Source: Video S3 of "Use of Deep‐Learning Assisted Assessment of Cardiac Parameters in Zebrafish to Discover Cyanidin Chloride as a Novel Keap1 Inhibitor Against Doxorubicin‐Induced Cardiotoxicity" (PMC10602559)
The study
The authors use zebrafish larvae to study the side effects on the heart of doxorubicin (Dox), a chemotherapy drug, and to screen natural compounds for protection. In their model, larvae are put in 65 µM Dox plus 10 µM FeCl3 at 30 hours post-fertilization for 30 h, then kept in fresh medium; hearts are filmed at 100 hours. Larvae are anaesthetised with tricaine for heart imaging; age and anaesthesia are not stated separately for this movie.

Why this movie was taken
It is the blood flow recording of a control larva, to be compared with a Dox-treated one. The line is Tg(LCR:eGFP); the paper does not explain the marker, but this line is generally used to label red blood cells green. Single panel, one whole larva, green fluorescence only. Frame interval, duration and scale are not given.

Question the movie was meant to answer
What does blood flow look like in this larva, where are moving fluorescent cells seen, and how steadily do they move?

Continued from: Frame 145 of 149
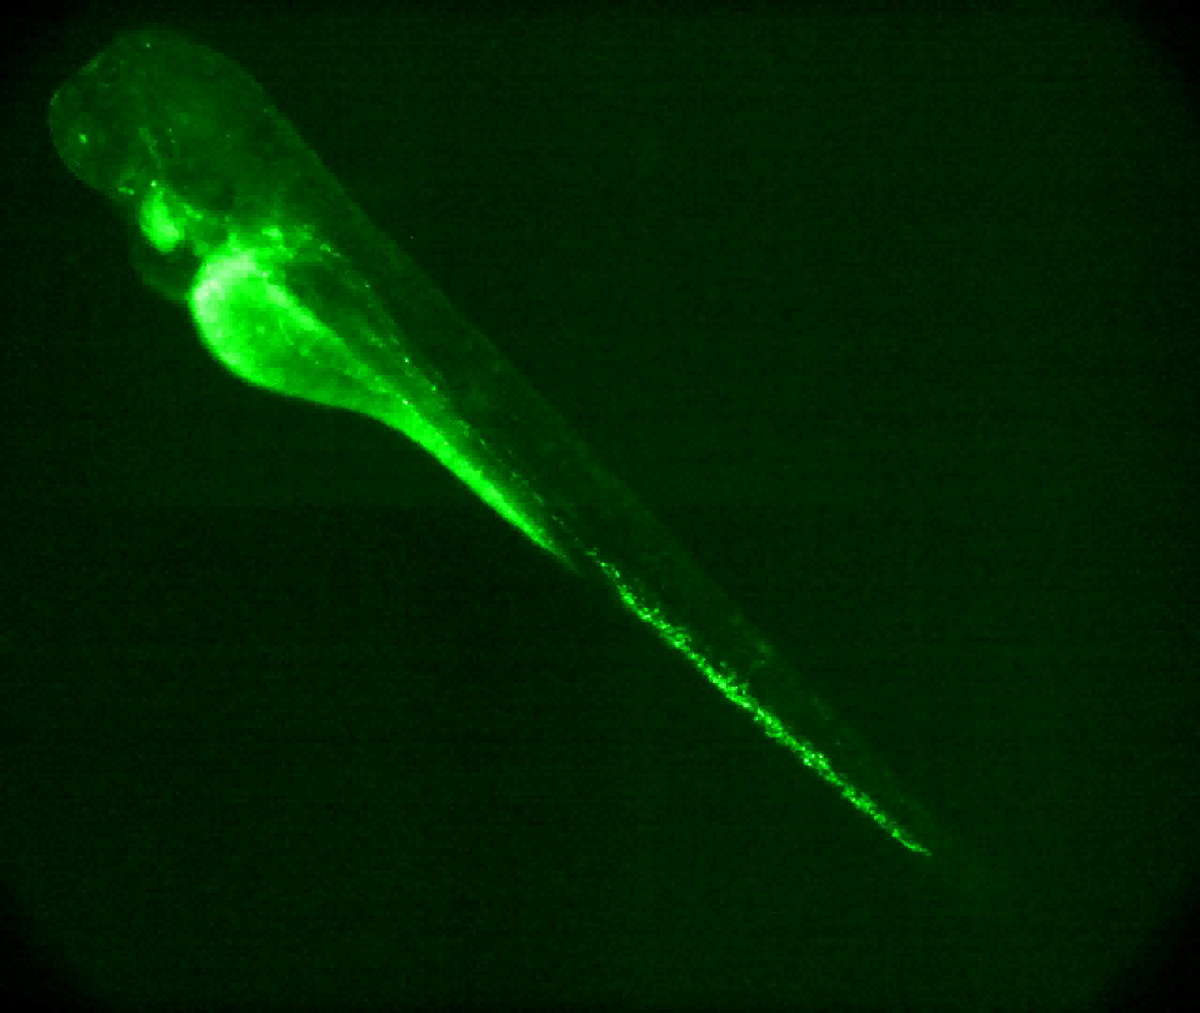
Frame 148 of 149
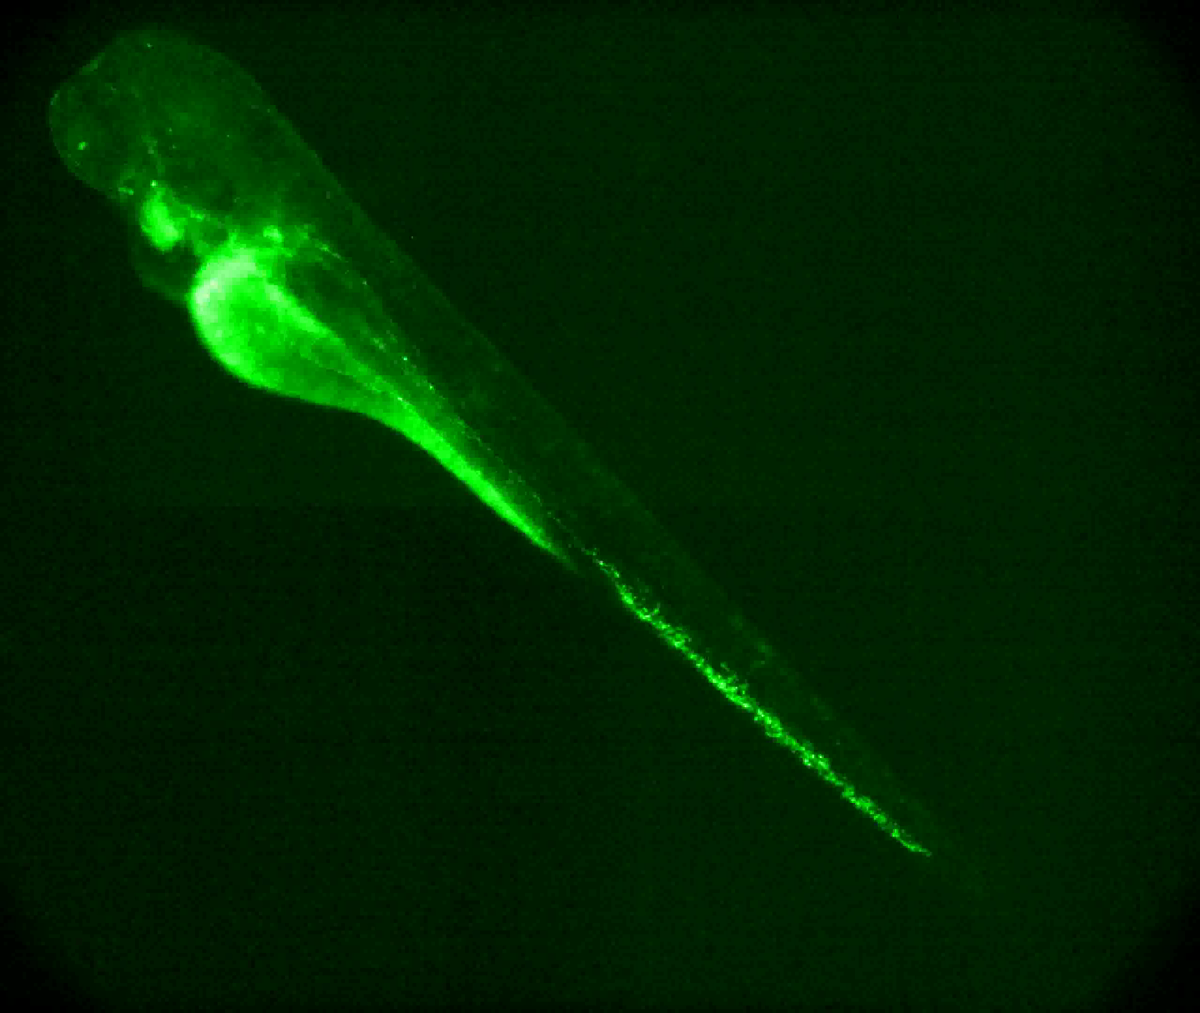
Circulation continues slowly as the recording ends. The heart's labelled pool stays slim and slightly angular, in the emptied part of its cycle, so these frames add no new filling. The two bright specks near the start of the yolk extension are still drifting headward with the rest of the venous row, by so little in three frames that they look stationary.

Elsewhere red cells respace modestly: the row over the probable swim bladder becomes fainter and less beaded, and a finer row lines the yolk extension. The line into the head is weaker, possibly through lost detail. The tail band keeps its density.

Overall, the heart beats regularly, about every 12 frames, yet moves blood slowly: venous cells travel headward by only about 1 to 1.5% of body length per beat, aortic cells are sparse and run tailward, and much of the tail band hardly moves. In the paper's other blood-flow movie the vein runs at about 6% of body length per beat beside a full aorta. Slow, sparse flow and a roomy pericardial space make this more likely the treated larva, though one animal of each cannot prove it.

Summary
The heart pumps regularly but moves LCR:eGFP-labelled cells, probably red cells, slowly around the circuit. Its blood pool fills and empties 12 times, about every 12 frames (full near frames 6, 19, 31, 43, 54, 68, 80, 92, 105, 117, 129 and 143), with no missed beat.

In the trunk, the main row above the yolk extension is probably the posterior cardinal vein: cells travel headward together, keeping order and spacing. One bright pair can be followed from beside the extension at frame 1 to near its start by frame 148. A sparser dorsal row, probably the dorsal aorta, carries single cells tailward about two to four times faster. Cells on the yolk flank run headward, as subintestinal vein flow does in other larvae (PMC4689221). Signal on the line into the head moves toward the heart.

The tail's ventral band hardly moves, fitting resident, slow or trapped erythroid cells in caudal hematopoietic tissue and vein.

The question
Moving cells are seen in the cardinal vein throughout, in the aorta intermittently (for example frames 24–36, 54–60, 97–110 and 139–143), on the yolk flank and in head veins. Venous movement is steady and nearly continuous, with no clear variation with the beat. It is spatially uneven: about 1.5% of body length per beat beside the yolk extension, and half that near its start. Absolute speed and heart rate cannot be given, because there is no clock or scale.

In the paper's other blood-flow movie, cells return through the vein at about 6% of body length per beat, the aorta forms a continuous stream, intersegmental vessels are filled, and the heart lies against the yolk. The beat takes a similar number of frames (about 13). This larva therefore has the poorer flow. Although the file order suggests the control, it more likely shows the doxorubicin-treated larva; one animal per movie cannot settle this.

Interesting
The beat rate is similar in the two movies, yet venous flow here is four times slower or more. Less blood per beat, fewer circulating cells or higher vascular resistance could explain this. I am confident of the difference, less so of its cause; ventricular volumes and cell counts in several siblings would separate them. In other doxorubicin-treated larvae stroke volume and heart rate both fall (PMC12517584).

Cells slow as they reach the start of the yolk extension (frames 63–148), where two close rows appear. A wider or branching vessel would slow them without a blockage. I am confident of the slowing, but not of the cause; an endothelial reporter would show the vessel's width.

The pericardial space is roomy throughout. Doxorubicin enlarges it in other work (PMC12517584), and the paper's treated heart movie shows gross swelling. My confidence in mild oedema is moderate; brightfield pericardial area in treated and control siblings would test it.

